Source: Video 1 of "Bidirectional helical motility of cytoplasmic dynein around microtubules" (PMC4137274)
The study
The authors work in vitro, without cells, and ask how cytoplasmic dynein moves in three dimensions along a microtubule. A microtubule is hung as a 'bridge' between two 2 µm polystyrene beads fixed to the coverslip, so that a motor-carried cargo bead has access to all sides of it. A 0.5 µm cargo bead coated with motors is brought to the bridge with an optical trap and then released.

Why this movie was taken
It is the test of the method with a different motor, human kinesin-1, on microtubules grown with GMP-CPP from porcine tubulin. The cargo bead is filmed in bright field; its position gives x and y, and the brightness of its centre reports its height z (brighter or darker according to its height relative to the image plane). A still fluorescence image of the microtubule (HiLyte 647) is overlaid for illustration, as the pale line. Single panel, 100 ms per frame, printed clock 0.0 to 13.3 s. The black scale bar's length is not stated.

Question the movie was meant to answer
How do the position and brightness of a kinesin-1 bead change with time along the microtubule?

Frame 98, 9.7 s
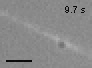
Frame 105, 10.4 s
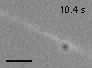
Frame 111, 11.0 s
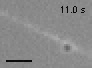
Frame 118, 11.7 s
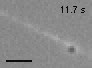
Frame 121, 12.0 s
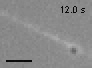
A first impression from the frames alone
Rotation seems to stop: the bead travels parallel to the microtubule on one flank for about 1.6 µm. Frames: from 9.7 to 13.3 s the dark bead advances about 1.6 µm (scale bar taken as 2 µm, which fits bead size). Its sideways distance stays near one bead radius, and after about 10.4 s its centre shows only flicker. Known: a supertwist of about 8.4 µm per turn should turn it by roughly 70° over that distance. From directly beside the track, that would bring it well back toward the line. An arc symmetric about the horizontal could keep the sideways distance equal, but should change brightness strongly and in one direction. Inference: the untwisted stretch could be a segment with a different protofilament number (13 protofilaments have almost no supertwist), or several motors on different protofilaments could hold the bead at one angle. The notes treat short pieces of this run as too brief to test rotation; taken together, the run does test it.

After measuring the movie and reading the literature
Kinesin bead nearly stops circling its track
In the one kinesin movie available, one bead that had been circling a microtubule kept almost the same side for its last 1.2 micrometres, after turning faster than the track's twist predicts; the cause was not tested.

The tests that would settle the cause cannot be run here: there is one kinesin movie, one bead and one slow stretch, with no motor count and no lattice map. What follows separates what is seen from what is inferred.

Kinesin-1 keeps to one protofilament, so its bead should circle a 14-protofilament microtubule about once in 6.4 µm. The first reader proposed that rotation stopped for the last 1.6 µm. That is not so. The bead does keep to one flank, 245±27 nm to the side, for 1.60 µm. But its brightness falls steadily, equal to sinking about 0.27 µm on the scaled calibration, close in size to the reader's own refutation test although opposite in direction. Over the full stretch an ordinary 6.4 µm helix fits better than no rotation (cost 42.3 against 51.7), with about 64° turned where 90° is expected.

A shorter slow stretch remains. In the last 1.16 µm no rotation fits much better than the ordinary helix (8.7 against 29.3). The turn is 6° to about 30°, depending on the fit, where 65° is expected. The side position, which needs no brightness, agrees: 241 nm against a predicted 102 nm. The microtubule overlay is straight there. The same fit sees 240° in 2.9 µm earlier, so it can detect rotation.

That earlier turning is faster than the supertwist. Counted from the top crossing, the total is near the 6.4 µm prediction, as if the bead ran ahead and then waited; counted over the whole run it still leads by 37°. One abrupt flip occurs near the start, possibly a remnant of placing the bead. The best reading, at about 0.5, is several kinesins on flexible tethers that only loosely fix the bead's angle. This is inference.

A 13-protofilament segment is possible, about 0.15. Such segments are common in porcine GMPCPP microtubules, but that count pools microtubules, and gliding assays found no pitch change along single ones. Shallow calibration at the dark end is as serious a rival, about 0.2.

None of four dynein movies has a flank run as long, but they use another motor. The paper reports an average pitch. Its Figure 1 supplement 1B plots another kinesin bead on one side for about 4.4 µm, with no remark in the passages read. The nearest later paper opened shows kinesin teams turning beads without advance. Uneven rotation is thus a new case of a known kind, shown for this one bead.

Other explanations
1. Locally untwisted lattice (13 protofilaments), about 0.15. FOR: 39.65% of porcine GMPCPP microtubule segments were 13_3 and 56.76% 14_3 (PMC9788831); it predicts a lasting loss of rotation. AGAINST: the source paper takes 96% as 14 protofilaments; the 40% pools different microtubules and does not give changes within one (in GTP microtubules, 3 protofilament/helix-start changes in 31.7 µm; the GMPCPP count was not read); it does not explain the faster turning just before; gliding assays found no pitch difference along single microtubules.
2. Brightness/height distortion plus an ordinary helix, about 0.2. FOR: the dark end of Fig 1D is shallow; fitted focal offset, and in a check also radius, ran to the edge of the allowed range; over the full 1.6 µm the ordinary helix beats no rotation; the knot fit leaves about 30° of turn in the last 1.16 µm. AGAINST: sideways distance alone misses the predicted return (241 vs 102 nm), and the late slow rate stays 4-5 deg/µm for every offset tried.
3. Anchor bead nearby, about 0.07. FOR: brighter lower-right corner; kinesin beads reorient at a bridge wall in later work. AGAINST: no anchor in frame; speed does not fall (444-469 nm/s); the slow stretch starts over 1 µm before the end.
4. Bent or moving microtubule, overlay mismatch, illumination drift, about 0.03. The overlay is a still, so bridge motion is not fully excluded.

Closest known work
NEAREST OPENED: PMC4137274 (source), Fig 1-S1B: a longer flank plateau of another kinesin bead, not discussed in the passages read. Left as new: only that in this movie height as well as side can be followed, showing fast turning and then a slow 1.2 µm.
PMC6783262 (opened at passages, Ferro 2019): 77±13% of multi-kinesin beads that met a bridge wall turned around the microtubule with no forward motion. Same: bead angle decoupled from advance. Differs: turning without advance at an obstacle; here advance with little turning.
PMC4569553 (opened at passages, Mitra 2015): kinesin-1 gliding on GMPCPP microtubules, median pitch 8.4 µm, more variable for microtubules under 12 µm, no difference between parts of one microtubule. Speaks against a lattice cause; gliding by many motors differs from one bead.
PMC9788831 (opened at passages, Guyomar 2022): 13 and 14 protofilament segments in porcine GMPCPP microtubules; structure only.
PMC7876049 (opened at passages, Maruyama 2021): 3D bead tracking on mixed 13/14 microtubules; says a single-protofilament tracker would show no helicity on 13. Kinesin-6, pitch about 1 µm.
NOT OPENED: Bugiel et al. 2018 Nano Lett, 'Measuring microtubule supertwist and defects by three-dimensional-force-clamp tracking of single kinesin-1 motors', seen in a reference list, not found in PMC. By title, the nearest test of local supertwist with kinesin-1.

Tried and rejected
Rotation stopped for the whole 1.6 µm: rejected. Constant pitch in the seen sense: cost 144 vs 85 for uneven turning; opposite sense 1219. Curved overlay: rejected. Illumination drift: rejected. Focal offset and gain grid: slow late rate persists, though fits reach the range edge. Fitted 344 nm jump at frames 94-95: not used, the bead has almost no contrast in frames 94-100. Stationary noise: unlikely for the final window, not for some window. Handedness not settled: bottom, left, top, right is right-handed if the image is unmirrored and bright means up, while the paper calls it left-handed; a mirrored view would reconcile this, untested. It does not affect the rate. Forward speed was lower in frames 61-97, 367±12 nm/s. Matching Fig 1-S1A to this movie failed.

